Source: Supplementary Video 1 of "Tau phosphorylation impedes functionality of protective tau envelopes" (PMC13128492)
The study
The authors ask whether phosphorylation of tau, a neuronal microtubule-associated protein, changes how it binds microtubules. Tau can bind as single diffusing molecules or cooperatively, as cohesive patches called envelopes. This is a cell-free assay with purified proteins, imaged by TIRF microscopy.

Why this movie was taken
It is one of a pair comparing phosphorylated and dephosphorylated tau at the same concentration; this is the phosphorylated sample. GFP-labelled human full-length (2N4R) tau was made in insect cells and not treated with phosphatase ("phospho-tau"). It was added at 1.5 nM to taxol-stabilized microtubules of porcine brain tubulin fixed to a coverslip. Magenta is the tau-GFP signal, brighter where more tau is present. The microtubules are not labelled in a separate colour in the frames shown. Single panel, 61 frames; the printed clock runs from 00:00 to 05:00 min, so about 5 s per frame if evenly spaced. Scale bar 5 µm.

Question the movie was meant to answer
How does phosphorylated tau at this concentration bind along microtubules over 5 min, and how is its signal distributed?

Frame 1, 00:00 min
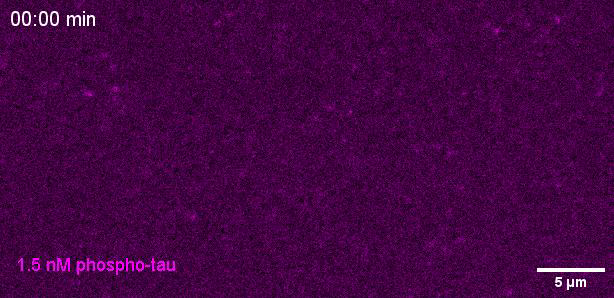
Tau is a disordered neuronal protein whose repeat domain and flanking proline-rich region bind along the outer surface of microtubules, while its acidic N-terminal projection extends away from the lattice. Here the system is reduced to taxol-stabilized brain microtubules fixed on glass and full-length tau-GFP in solution. From other work, tau can land singly, diffuse along the lattice and leave within seconds, or bind cooperatively with its neighbours as an envelope, a cohesive patch with sharp boundaries that grows from its edges. Phosphates add negative charge to tau, so they could weaken its attraction to the acidic tubulin surface, its contacts with other tau molecules, or both. This sample keeps the phosphorylation acquired in insect cells, and the test is which binding mode it shows at 1.5 nM.

At the start, very little tau is bound. The tau-GFP signal is mostly diffuse background with a few faint, isolated spots, and no continuous line traces a microtubule. The spots are probably single molecules or small clusters, but without a tubulin channel I cannot tell whether they sit on microtubules or on the glass. No envelope is visible. If tau has only just been added, this may simply be a lattice not yet loaded, so sparse binding now does not yet show low affinity.

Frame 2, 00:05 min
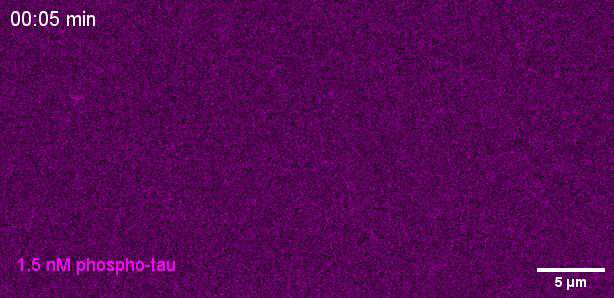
Tau has not yet built up on the lattice. Instead, the diffuse tau-GFP signal has risen evenly across the field within 5 s, while the isolated spots have faded to one faint patch at most. An even rise without lines fits more free tau entering the solution just above the glass, probably as the 1.5 nM sample flows in, though a small focus shift during flow could also raise the haze and blur single molecules.

The spots seen at the start did not persist, so they did not seed envelopes that are visible here. They may have been tau that unbound within seconds, which is typical of single-molecule binding in other work, but bleaching or the brighter background could also hide them. With free tau probably only just arriving, this frame still says little about the affinity of phospho-tau for microtubules.

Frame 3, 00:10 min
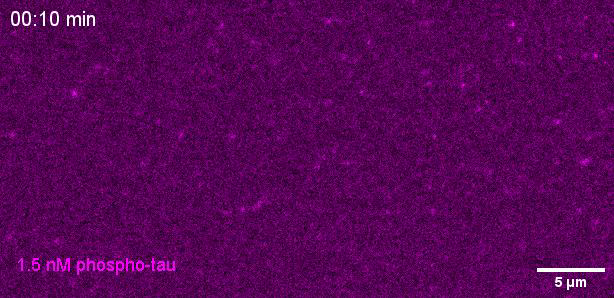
Phospho-tau is now probably landing on surfaces at many separate points. Several dozen discrete tau-GFP spots stand out where the previous frame showed one faint patch, while the diffuse signal stays high. The spots are small and scattered, as expected if single molecules or small groups bind independently, and none line up along a long straight track. Because spots at the surface are now resolved, a well-loaded microtubule in this field should show, so tau has probably not yet reached the lattice in quantity.

In one place a few spots align into a faint, broken streak about 3 µm long, the first hint of a filament collecting tau. Its patchy signal lacks the even density and sharp ends of an envelope, so it more likely reflects several separate molecules close together, or tau diffusing during the exposure.

The spots appeared all over the field within 5 s, so regained focus may have revealed some already-bound tau, which would strengthen the focus explanation for the earlier haze.

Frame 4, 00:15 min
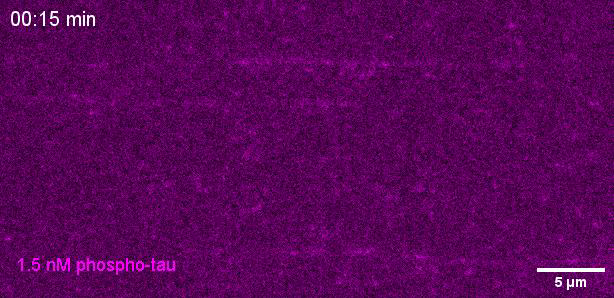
Phospho-tau loads onto what are probably microtubules within this single 5 s step. Tau-GFP traces three faint, roughly parallel lines, each about 20 µm or longer though broken, on lattice that carried little or no detectable signal at 00:10, when spots on the glass were already resolved. Straight tracks of this length fit filaments fixed to the glass, and their shared direction would fit alignment by flow when the microtubules were attached. Tau has therefore probably just reached the chamber surface at binding concentration.

Tau appears along much of each filament at once, as expected if molecules land at many independent sites rather than spreading from one nucleus. The signal is only slightly above the background and is uneven, with brighter stretches that fade gradually into gaps. No stretch has the sharp boundary of an envelope, so sparse, diffusing tau is the simplest reading, although small cooperative patches could be hidden at this signal level.

The spots away from the lines are about as numerous as before. Roughly a quarter of those at 00:10 are still at the same sites, probably tau stuck to glass, while the others have been replaced, probably by brief contacts. The earlier short streak also lies off the lines and is barely visible, which weakens my reading of it as a microtubule.

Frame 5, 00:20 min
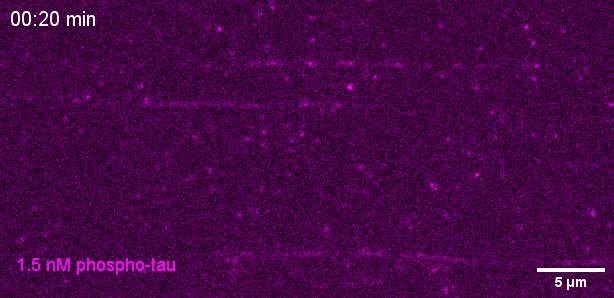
Phospho-tau stays on the same three filaments, but its distribution along them has changed within 5 s. The clearest case is the middle filament, where tau-GFP now forms a faint, fairly even stretch about 8 µm long, starting near a brighter spot at one end and fading toward the other. The other two filaments remain beaded and broken.

That stretch is the first candidate for an envelope, but I would not call it one yet. Its signal is low and only one end looks abrupt. In other work envelopes extend from their edges far too slowly to cover 8 µm in 5 s, so tau probably landed all along this segment. An overlapping second microtubule or locally better focus could also make it stand out.

The diffuse signal has dropped while spots on and off the filaments have sharpened. Improved focus explains both together, so the earlier haze was probably partly defocus, and my reading of it mainly as arriving free tau was too strong.

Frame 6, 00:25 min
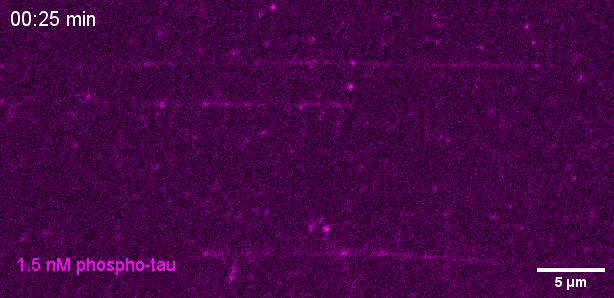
Phospho-tau is rearranging along the filaments rather than settling into a fixed patch. On the middle filament, the 8 µm stretch I flagged as a possible envelope has broken up within 5 s: its abrupt end has lost most of its signal, leaving an isolated spot and short segments, and tau-GFP now also shows farther along the same filament. An envelope should hold its boundaries and density between frames, so this argues against that reading and favours molecules that bind, diffuse and leave independently.

On the other two filaments, tau now traces more continuous lines. The lower one is at its densest so far, with signal running over about 14 µm without a break and following a gentle bend, so this is probably one curved microtubule. Sparse molecules moving during the exposure would probably blur into such a line, and no sharp step in density divides it. A short, faint streak also crosses steeply near the other end of the lower filament, probably a fourth microtubule collecting tau.

Off the filaments, one bright spot between the upper two has stayed in place, so it is probably tau stuck to the glass, while many others have been replaced by new ones.

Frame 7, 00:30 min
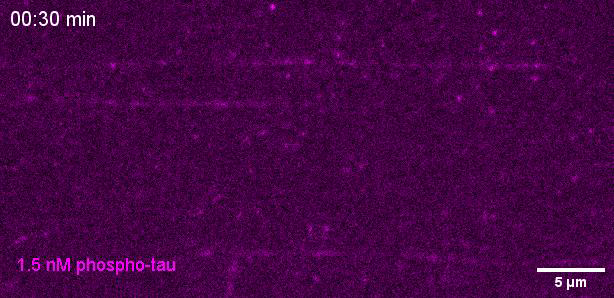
Phospho-tau keeps exchanging along the same filaments without an obvious net gain. On the middle filament, the gap between the isolated spot and the short segments has filled, giving a faint tau-GFP line about 10 µm long that fades at both ends. Meanwhile, the roughly 4 µm segment farther along has nearly vanished. Gain and loss on one filament within 5 s fit tau that lands, diffuses and unbinds independently, though local focus differences could contribute. The refilled region may overlap the earlier candidate patch, so a preferred stretch of lattice remains possible, but it has no stable, sharp edge.

The upper filament shows brighter stretches in two places, while the lower one is dimmer and more broken, so any density differences remain patchy and low.

The bright spot between the upper two filaments has gone: if it was tau stuck to the glass, as I suggested, it has since detached or bleached. The pair near the lower filament persists but is dimmer.

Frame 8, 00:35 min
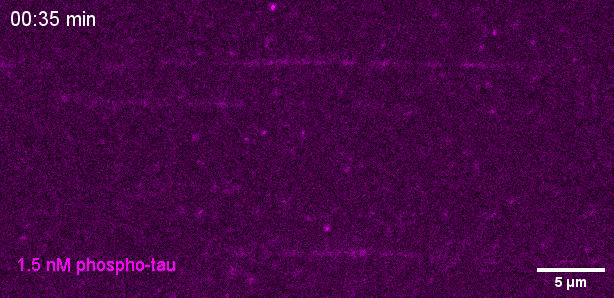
Phospho-tau keeps redistributing, with gains in some places offset by losses in others. On the upper filament, the central brighter stretch has stayed in place over about 8 µm, its signal spread more evenly than before, while tau-GFP has faded from the outer part of the stretch near the far end, leaving signal mostly on its inner side. The lower filament shows a faint line about 10 µm long, and the middle one has dimmed.

The central stretch is worth following because it has lasted two frames, so tau may favour that lattice or be starting to cooperate there. Its signal is still low and beaded, though, and its limits are gradual rather than sharp. Repeated independent landing and diffusion on that lattice remain the simpler explanation.

Off the filaments, one member of the pair near the lower filament has vanished while the other has brightened, so glass-bound tau probably turns over too.

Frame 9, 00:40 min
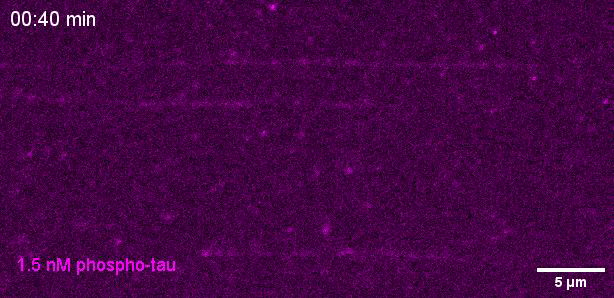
Phospho-tau is still exchanging on the lattice, and the stretch I was following on the upper filament has not held together. Its central 8 µm has thinned to separate beads within 5 s, while faint tau-GFP now traces nearly 40 µm of that filament. A cohesive patch should have kept its density and edges, so this weakens the idea that cooperation was starting there and favours tau that binds, diffuses and leaves independently.

The middle filament gained signal instead, with a fairly even stretch about 8 µm long and a separate, fainter segment farther along. The stretch fades at one end, and the other lies close to where signal stopped in the previous frame. That could mark a favoured region or a junction between two microtubules, so its persistence will be the test.

On the lower filament, a bright spot has appeared at one end of a broken line, probably newly landed tau. Nearby, the off-filament spot remains, consistent with longer-lived binding to glass.

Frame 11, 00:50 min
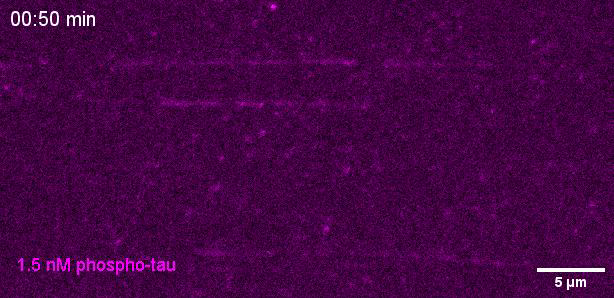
Phospho-tau has swung back onto the middle filament, refilling lattice it had just left. The middle filament's 8 µm stretch, whose persistence was to be the test, had almost faded by 00:45 and is back by 00:50, brighter but broken, about 10 µm long and with its start shifted by about 1.5 µm. An envelope should not dissolve and reform this fast, so independent exchange still fits better. The upper filament was bright during the dip, so a general loss of focus is unlikely. Repeated refilling of this region could reflect favoured lattice or an overlapping microtubule.

The upper filament has redistributed tau more than gained it. Tau-GFP first concentrated in a central stretch of about 7 µm, then extended mainly toward one side to about 18 µm. The other end is now abrupt, close to where the bright signal also ended in the last two frames, with a gap of about 2 µm before a fainter segment. This could be an early envelope edge, but a gap between two microtubules is equally plausible.

The lower filament dimmed and lost its bright end spot, so changes on the three filaments are not coordinated.

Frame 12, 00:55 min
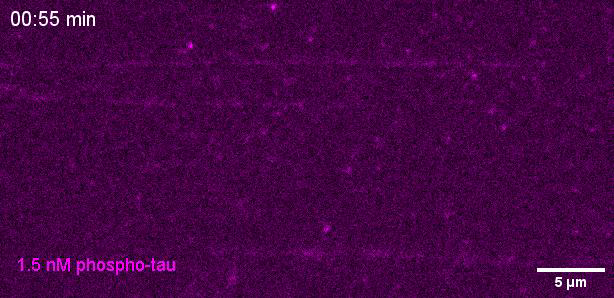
Phospho-tau has not kept the denser binding it showed 5 s ago. The middle filament has lost almost all of its bright 8 µm stretch, keeping only faint tau-GFP beads, while weak signal now shows toward its outer end. Focus loss alone is unlikely, because the glass-bound spot near the lower filament is still distinct and a bright new one has appeared above the upper filament. Most of that tau has probably unbound or diffused away, so this stretch is not cohesive, although the lattice there may still be favoured.

On the upper filament, the line has dimmed and faint tau now spans the 2 µm gap beside the abrupt end. That argues against my suggestions of an envelope edge or a break between microtubules; the gap was probably a chance lack of tau.

The lower filament has instead gained short, blurred patches centrally, so exchange remains local and uncoordinated between filaments.

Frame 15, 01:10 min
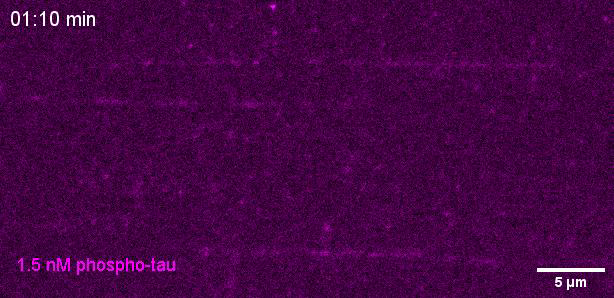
Phospho-tau is still turning over without building up, and after 70 s this sparse binding looks more like a steady state than a lattice waiting to be loaded. The upper and middle filaments had dimmed by 01:05 and then regained some tau-GFP by 01:10, while the lower one rose through both steps. A glass-bound spot near the lower filament was brighter at 01:05 than in the frames on either side, so general focus loss is unlikely and tau had probably left the two filaments that dimmed.

The tau that returned is spread differently. The middle filament carries three segments of about 2–3 µm with gaps between them, the upper one a faint line of about 18 µm along one half and beads along the other, and the lower one a broken line of about 16 µm. The middle segments are fairly distinct, but they were not there as such 5 s earlier, so they are probably chance groupings or briefly favoured lattice rather than envelopes.

A fainter segment beyond the lower line sits slightly to the side, where signal ran on continuously at 00:25, so it probably lies on the bent end of the same microtubule.

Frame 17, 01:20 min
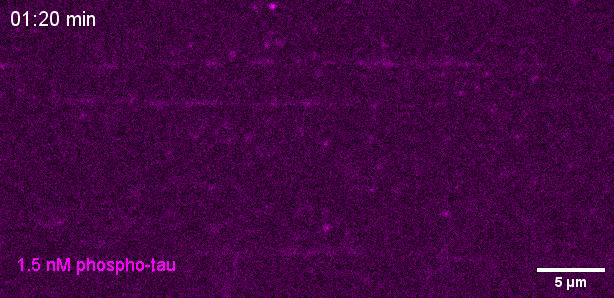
Phospho-tau is still moving on and off each filament independently, with no lasting gain. By 01:15 the middle filament had lost its three segments, while tau-GFP had concentrated in a central stretch of about 5 µm on the upper filament and one of about 6 µm on the lower. By 01:20 this had reversed: the middle filament carries a broken line of about 18 µm, the upper stretch has thinned to short patches, and the lower one is a faint smear. Filaments changing in opposite directions while the glass-bound spot near the lower one stays distinct argue against focus or bleaching as the main cause.

The upper stretch was among the denser ones so far, yet it lasted only about one frame. A cohesive envelope should persist longer, so it was probably a brief crowding of independent molecules.

The sideways segment beyond the lower line was occupied again at 01:15 before fading, which supports real lattice there and fits the bend in that microtubule.

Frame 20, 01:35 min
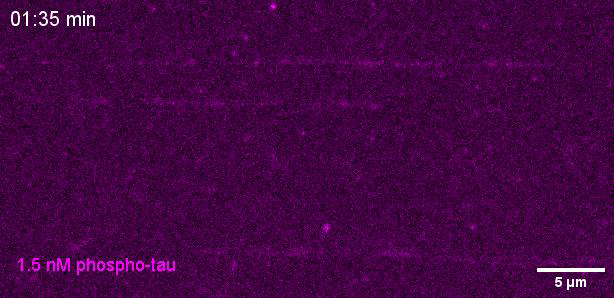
Phospho-tau is still exchanging quickly, but the upper filament now holds tau mainly along one half. Tau-GFP stayed on that half throughout these 15 s while its pattern kept changing. By 01:30 it had gathered into denser segments, and by 01:35 it is a dimmer, beaded line of about 12 µm with a separate 5 µm segment farther out. Occupancy lasts here longer than any individual patch does, which fits a lattice region that tau favours, or an overlapping microtubule, refilled by independent molecules. A cohesive envelope should have kept its edges.

The middle filament briefly concentrated tau in a stretch of about 5 µm at 01:25, then lost that density and now carries a faint segment plus beads farther along. The lower filament partly refilled and ends as a broken line with a short segment beyond a gap.

The glass-bound spots near the lower filament and above the upper one lasted throughout, so GFP can survive this imaging, and the faster losses on the lattice are probably unbinding or diffusion rather than bleaching.

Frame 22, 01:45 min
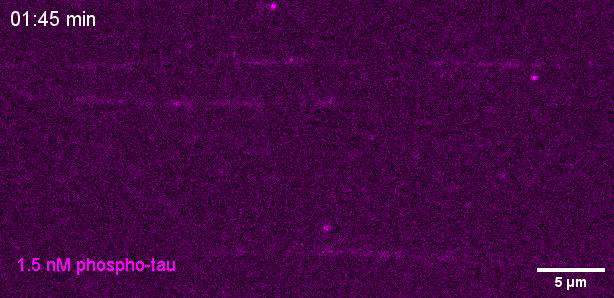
Phospho-tau continues to exchange without lasting gain, even on the part of the upper filament that it favours. At 01:40 tau-GFP formed a nearly continuous line of about 13 µm there. Five seconds later a gap of about 5 µm had opened within that line, leaving a 6 µm outer segment, while tau showed again in a central stretch and on the opposite half. A cohesive envelope should not lose its interior this quickly. A single gap does not remove the preference, though: averaged since loading, the central and outer lattice has carried about twice the tau of the opposite part. An overlapping second microtubule would explain that simply, since independent molecules would find twice the lattice, but locally favourable tubulin or lattice lying closer to the glass is also possible.

The middle filament briefly gathered tau into a bright patch of about 2 µm, which then gave way to dimmer separate segments. The lower filament instead carries a stretch of about 6 µm.

A spot just off the upper filament brightened through both steps, probably tau binding to the glass. That gain contrasts with the rapid turnover on the lattice.

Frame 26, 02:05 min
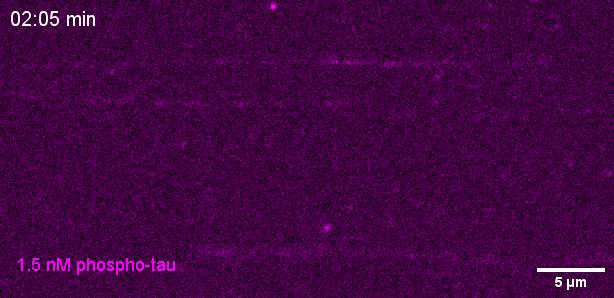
Phospho-tau keeps landing and leaving without settling, even where it lingered briefly. On the middle filament, a patch of tau-GFP stayed near the same place from 01:45 to 01:55, lengthening from about 2 to 3 µm, then almost vanished by 02:00. Ten seconds of occupancy could reflect weak, short-lived tau–tau contact or favoured lattice, but chance rebinding explains it equally well. Tau also spread along about 8 µm toward that filament's outer end, then thinned within 5 s.

On the upper filament, tau moved from one half to nearly 40 µm of lattice at 01:55, then split into separate segments. By 02:05 it had concentrated in a 6 µm stretch that was nearly empty 5 s earlier, so this is rapid refilling rather than envelope growth. The lower filament's dense stretch broke up, leaving a faint, diffuse line.

The spot just off the upper filament dimmed and disappeared, correcting my reading of steady accumulation on glass; its tau detached or bleached.

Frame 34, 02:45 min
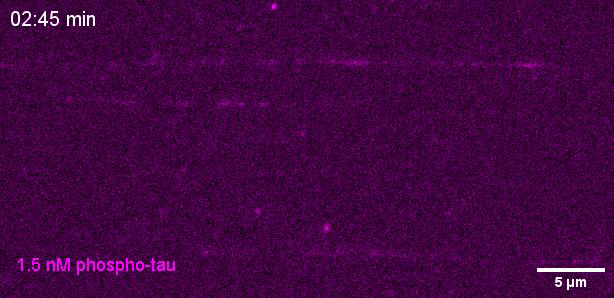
Phospho-tau is still binding and leaving quickly, with no build-up over these 40 s, although it keeps returning to some stretches of lattice. On the upper filament, tau-GFP was dense in the central stretch at 02:05 and 02:10, gathered there again at 02:30, largely left by 02:40, and now forms a patch of about 3 µm. A patch of about 2 µm has also formed near the filament's outer end. These returns fit the lattice preference seen earlier, or an overlapping microtubule, but emptying between visits argues against a cohesive envelope.

The lower filament carried a beaded line of about 14 µm at 02:40 and dimmed within 5 s, while tau on the middle filament regrouped into short segments.

Between the middle and lower filaments, an off-filament spot brightened and faded repeatedly at one position, suggesting a sticky glass site that rebinds tau, or GFP blinking. The spot just off the upper filament, which had vanished by 02:05, also came back at 02:20 and 02:40, so permanent bleaching does not explain its loss. The two long-lived glass spots persist.

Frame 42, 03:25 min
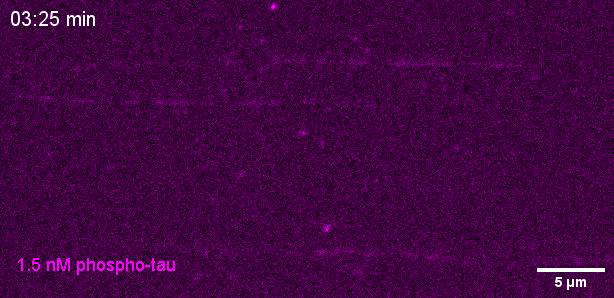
Phospho-tau is still exchanging rather than accumulating. The middle filament shows this most clearly: at 02:50 most of its signal was in one patch of about 3 µm, by 03:00 tau-GFP formed a beaded line of about 15 µm, by 03:10 it had gathered into two patches within about 5 µm, and by 03:20 it was spread along most of the filament. It is now dim and broken again. The total on this filament varied only modestly while its layout changed completely, as expected if a small number of molecules keep landing, diffusing and leaving at independent sites.

On the upper filament, the two patches seen at 02:45 did not persist. Tau gathered elsewhere by 03:10, and now occupies two segments of about 4 µm toward one end. Their separation looks distinct, but the pattern differed 5 s earlier, so these are not established envelopes.

The lower filament brightened at 03:00, when its line again ran into the slightly sideways segment, as expected for one bent microtubule. It then dimmed unevenly.

An off-filament spot returned at one position at 03:05 and 03:25, probably rebinding or blinking. The two long-lived glass spots remain, making bleaching an unlikely cause of the rapid lattice changes.

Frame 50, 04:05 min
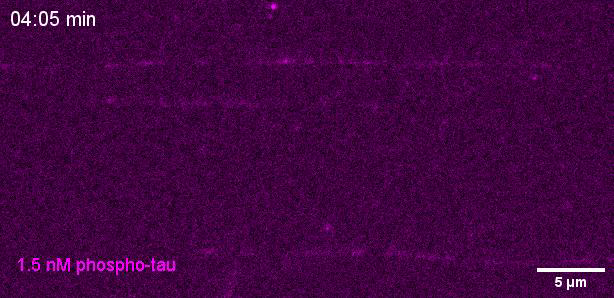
Phospho-tau is still in rapid exchange after four minutes, with binding no denser than in the second minute, so time alone does not seem to let envelopes establish at 1.5 nM. On the upper filament, tau-GFP formed two segments of about 6–8 µm at 03:45. The gap of about 7 µm between them filled within 5 s, too fast for envelope edges to grow together at rates known from other work. That line has since thinned to beads along nearly 40 µm, with one brighter spot.

The middle filament concentrated tau into a patch of about 4 µm at 03:45, largely lost it by 03:50, carried about 8 µm of denser signal at 04:00 and is dim again. The lower filament lost a bright end spot and broke up, while faint tau now follows its line sideways, further supporting a bend.

The glass spot near the lower filament has dimmed, perhaps by partial bleaching or loss of tau, but the one above the upper filament remains bright.

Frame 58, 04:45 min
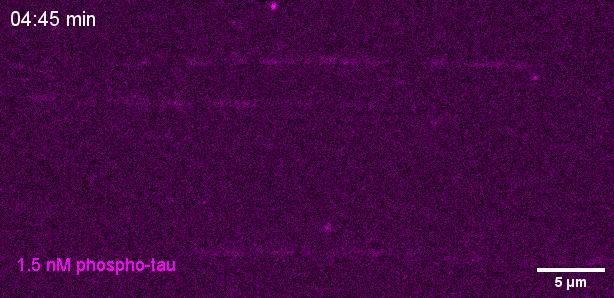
Phospho-tau is still exchanging without net build-up, and even its sharpest-edged stretch proves short-lived. On the middle filament, tau-GFP formed a line of about 6 µm at 04:25 with one abrupt end, resembling an envelope edge. By 04:30 that edge had gone, leaving two short patches; tau then spread into beads and now occupies separate segments of about 2–3 µm. A cohesive edge should have outlasted one frame, so this was probably a chance grouping of independent molecules.

The upper filament lost tau along most of its length by 04:10, then refilled in changing segments. Its signal repeatedly stops near the same outer point while the density inside varies, so that limit is probably the microtubule's end rather than an envelope boundary. The lower filament is again a thin, faint line.

The glass spot near the lower filament dimmed and partly recovered, so permanent bleaching alone does not explain its earlier fading; blinking, rebinding or small focus changes could.

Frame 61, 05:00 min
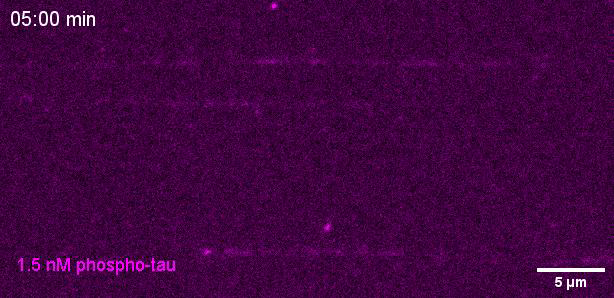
Phospho-tau ends the movie as it has behaved since the first minute, exchanging along the lattice without building a lasting patch. The lower filament had lost roughly a third of its tau by 04:50, its lowest level since loading, while the glass spot beside it brightened, so that tau had probably left rather than gone out of focus. It then refilled into a broken line of about 15 µm, with a bright spot appearing at the microtubule's end in the last 5 s, too brief to call a nucleus. On the upper filament, tau-GFP moved to the outer half and then back into short central segments, while the middle filament's brighter patches thinned to faint beads.

Over five minutes at 1.5 nM, tau binds sparsely and diffusely, and no stretch keeps both density and sharp edges, so independent, short-lived binding remains the best reading. Small, transient cooperative groups could escape detection. Whether phosphorylation prevents envelopes needs the dephosphorylated sample, which this movie does not show.

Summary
Tau binds the microtubule surface through its repeat and proline-rich regions, either as single diffusing molecules or, at sufficient density and affinity, as cohesive envelopes. Here insect-cell phospho-tau met taxol-stabilized microtubules at 1.5 nM. At 00:00 only scattered spots showed, and at 00:10 the lattice was still essentially bare. By 00:15 tau-GFP faintly traced three roughly parallel lines, probably microtubules, appearing at many points along each within 5 s rather than spreading from one nucleus. Binding was highest around 00:25–00:30, then settled to a level that fell only slightly over five minutes.

From then on, tau redistributed without lasting gain. Denser stretches of about 2–9 µm formed and dissolved, mostly within one 5 s frame, as on the middle filament between 00:50 and 00:55. Apart from a fixed preference for some lattice, the pattern in one frame did not predict the next. That fits the dwell time of about 1.75 s measured elsewhere for single insect-cell tau molecules (PMC13714281). The filaments fluctuated independently while glass-bound spots stayed visible, so focus or bleaching cannot explain most losses. A sharp edge at 04:25 was gone by 04:30. At 05:00 binding was still sparse and broken, fitting a rough steady state of landing, diffusion and unbinding.

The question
At 1.5 nM, phospho-tau binds sparsely and diffusely along microtubules, as weak, uneven, constantly changing lines, with no lasting envelope in five minutes. For this sample the movie answers clearly: 00:25, 00:55, 02:05 and 05:00 show low, patchy signal that is rearranged each time, and 04:25–04:30 shows the most envelope-like edge disappearing. The underlying mechanism is only partly answered. Individual molecules are not tracked at 5 s intervals, there is no tubulin channel, and small transient clusters could escape detection. This movie alone cannot show that phosphorylation prevents envelopes. In the paired movie of dephosphorylated tau at the same concentration, bright, sharp-edged patches appear within about 30 s on some microtubules, stay in place and lengthen by only several nanometres per second, while tau elsewhere stays diffuse. The contrast supports an effect of phosphorylation, from one field of each sample. It need not be absolute: in other work insect-cell tau does form envelopes, but at substantially higher concentrations (PMC13714281).

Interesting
A bright tau spot recurs at the same end of the lower filament (clearest at 00:25, 00:40, 02:40, 02:55, 04:15 and 05:00), weak or absent between visits. The averaged signal shows the filament stops there, so this is probably a microtubule end that tau visits often, though sticky glass is possible. Confidence is moderate; labelled tubulin with polarity marks and a landing-site map would test it.

The central and outer upper filament carries about twice the tau of the opposite part throughout the movie, with a sharp step between them, although its patches do not last. The middle of the middle filament is likewise favoured. This preference is reproducible, so chance is unlikely; an overlapping second microtubule would explain a twofold step simply, with favourable lattice or height above the glass as alternatives. Check for bundles by interference reflection microscopy.

Scattered off-filament spots are common at 00:25 but rare by 02:05 and 05:00, while two persist, near the lower filament and above the upper one. Lattice binding fell far less over the same time, so loss of tau from solution is probably not the main cause; glass sites may fill or their GFP may bleach. I am sure of the decline, unsure of its cause; vary laser exposure and image passivated glass without microtubules.

